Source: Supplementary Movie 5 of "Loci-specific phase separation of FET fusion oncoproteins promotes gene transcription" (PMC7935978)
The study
The authors use DNA Curtains, a cell-free assay in which Lambda DNA molecules, each tethered by one end to a lipid bilayer, are aligned at barriers, stretched by buffer flow and imaged by TIRF microscopy, to study FET fusion oncoproteins. When flow stops, DNA and anything bound to it retract; signals stuck to the surface stay put.

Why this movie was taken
By its caption, DNA carrying 25 GGAA repeats was loaded with EWS-FLI1, then incubated for 10 min with 1 µM mCherry-tagged Pol II CTD (26 repeats) in 25 mM KCl, and filmed afterwards. Top, green: 488 nm laser only (YOYO-1-stained DNA). Bottom, magenta: second laser only. Unsure: the caption gives 561 nm (mCherry), but the frames are labelled 640 nm, the laser listed for Movie 7 (FUS-Gal4, Fluor647-UTP labelling RNA), so the label or the file may be swapped. Timing and scale not given.

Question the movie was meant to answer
Does the magenta-labelled molecule associate with the protein-loaded DNA, and if so where along it?

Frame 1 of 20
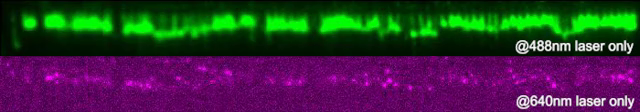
This is a cell-free reconstruction of how a fusion oncoprotein might gather transcription machinery on its target DNA. Each Lambda DNA is tethered by one end to a fluid lipid bilayer, lined up at a barrier and carries 25 GGAA repeats. From other work, the FLI1 half of EWS-FLI1 binds GGAA repeats, while the disordered EWS half self-associates into condensates and can bind the similarly disordered heptad repeats of the Pol II CTD. The experiment asks whether that second partner joins EWS-FLI1-loaded DNA, and where.

The loading and incubation are already over. Much of the DNA now lies in a dense, uneven YOYO-1 band, with faint thin strands reaching from it toward one edge, probably the tethered side. Strands this unevenly stained suggest gathered DNA, through EWS-FLI1 bridging, slack flow or both; one frame cannot separate these. The second-channel molecule forms discrete puncta in a patchy row at about the band's level, with some sitting off it, so it is concentrated near the DNA rather than coating it evenly. It is CTD-mCherry by the caption, but the 640 nm label leaves labelled RNA possible. Whether the puncta ride on DNA or stick to the surface needs a change in flow.

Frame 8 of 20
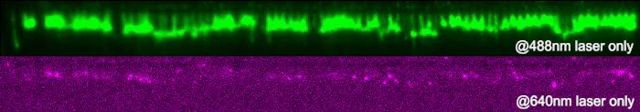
The second-channel molecule now behaves like cargo on elastic DNA: most of its clusters retract together toward the presumed tethered side, keeping their order. They move by roughly a quarter of the dense DNA band's width, and the change comes as a single step at the end of this interval, as expected if flow dropped and the DNA they sit on recoiled. Drift cannot explain it, because some spots stay exactly where they were, including a bright one at the dip in the right-hand DNA and faint ones beside the curtain. The bright one is probably stuck to the surface. Spots close to the tether also barely move, which either sticking or attachment near the tether would give.

Clusters are fainter overall, most obviously those on the tether side of the band, which dim while moving. Slack DNA lifting partly out of the thin illuminated layer is a likely reason; release or bleaching remains possible.

The YOYO-1-stained DNA holds its contour and length. This need not count against co-movement: this group's protocol for the assay records the YOYO-1 and mCherry signals one after the other (PMC10195810), so the two panels probably do not show the same moment. Stable DNA here therefore says little about EWS-FLI1 bridging.

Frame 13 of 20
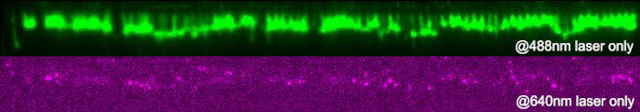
The second-channel molecules stay bound through a complete retraction and return. After holding the retracted arrangement for the rest of the interval, the clusters step back away from the presumed tethered side, and nearly all regain the positions they had at the start, with the same order and sideways spacing. Spots that did not move earlier still have not moved. This is what clusters carried on single-end-tethered DNA should do when flow stretches it again, with the molecule, CTD by the caption, probably held there by contacts with EWS-FLI1. Flow itself is not shown.

The weak spots on the tether side of the row, dimmed during the retraction, brighten again at their original places. They are therefore not new binding, and their recovery argues that they had gone out of the illuminated layer rather than been released or bleached. Overall brightness is still a little below its starting level, which modest bleaching or loss could explain. Persistence of the pattern points to association that survives a change in DNA tension, although exchange of individual molecules within a cluster would not show.

The gathered YOYO-1-stained DNA keeps its contour, again probably because the channels were not recorded together. Preferential loading at the GGAA repeats cannot be read from this.

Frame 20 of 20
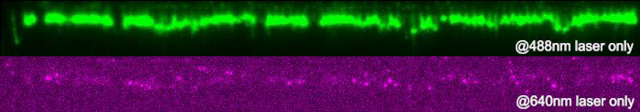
The DNA now shortens toward its presumed tethered edge, in one step at the very end after being unchanged through the rest of the interval. The far edge of the dense YOYO-1 band retracts by about a third of the band's starting width and the fine strands between band and tether shorten, while their outer limit stays nearly in place, so this is not field drift. Recoil of flexible DNA under weaker flow is the likeliest cause, though flow is not shown; further EWS-FLI1 bridging would not readily explain such an abrupt, coordinated movement. The band keeps its broad stepped contour, as neighbouring DNAs would if bridged, or if they simply recoiled alike.

The second-channel puncta do not follow, but even their background speckle is unchanged, so this panel is a held image and cannot show surface sticking. The informative comparison is with the earlier retraction of the puncta: the shortened DNA now lies where the retracted clusters lay, without an offset, and it has moved in the same direction by a similar amount. The DNA and the second-channel molecule thus make matching movements at different playback times, which supports most clusters riding on DNA. Their identity and preference for GGAA repeats remain unresolved.

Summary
In this cell-free system, EWS-FLI1 loaded on 25 GGAA repeats offers a disordered EWS region; from other work, FET proteins including EWSR1 bind the Pol II CTD (PMC8284321). The Lambda DNA serves as a flexible tether for the complex. Real times are not given, so I use frame numbers.

At frame 1, YOYO-1-stained DNA lies in a dense, stepped band joined by thin strands to the presumed tethered edge, and second-channel puncta form a patchy row at the band's level. The puncta show only three states: starting positions to frame 7, most clusters retracted toward the tether in frames 8 to 12, and from frame 13 a return to nearly the same places. A few spots never move. The DNA is unchanged until frame 20, when it retracts by a similar amount while the puncta panel is a held image. This group's protocol records the two lasers in turn and switches flow on and off (PMC10195810), which explains why the matching movements do not coincide. Weaker flow is the likely cause, though flow is not shown.

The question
Association: yes for most puncta, on good evidence. They retract and return as molecules on elastic DNA would, spots fixed in the same field exclude drift, and the retracted clusters (frame 8) line up with the retracted DNA (frame 20). A minority, including one bright spot, stay put and are probably stuck to the surface. The two labels are never seen moving at the same moment.

Along the DNA, the signal concentrates in discrete clusters mostly within the dense band, with fewer toward the tether. Without a map of the repeats, an EWS-FLI1 signal or a repeat-free control, loading at GGAA repeats is not shown here. In related work, the DNA-binding domain of FLI1 alone recruited few CTD puncta (PMC10195810). The molecule is probably CTD-mCherry: the caption names no RNA polymerase or labelled nucleotide, and the companion Movie 4 also carries a laser label that disagrees with its caption. The 640 nm label still leaves this unproven.

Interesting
First, the dense DNA keeps its broad stepped contour while shortening (frames 13 and 20). Neighbouring DNAs may be bridged by EWS-FLI1, or may simply recoil alike; in Movie 1 the curtain also shortens into one continuous band before any protein is added. Confidence in bridging is low. Compare with an EWS-FLI1 mutant that cannot self-associate.

Second, the puncta are uneven along the band: some stretches of dense DNA carry bright clusters and others little signal (frames 1 and 13). Condensates may differ in size or in capacity for the partner. I am fairly sure of the unevenness, less of its cause. Labelled EWS-FLI1 imaged simultaneously would show whether partner signal scales with it.

Third, the cluster pattern survives retraction and return (frames 1, 8 and 13), and spots that dim while retracted brighten again in place. Attachment therefore withstands a change in DNA tension, with fairly high confidence, although molecular exchange is invisible. Photobleach single clusters to measure exchange, and cycle the flow with both channels recorded together. Salt is reported to affect recruitment (PMC10195810), so a salt series could test how far the contacts are electrostatic.

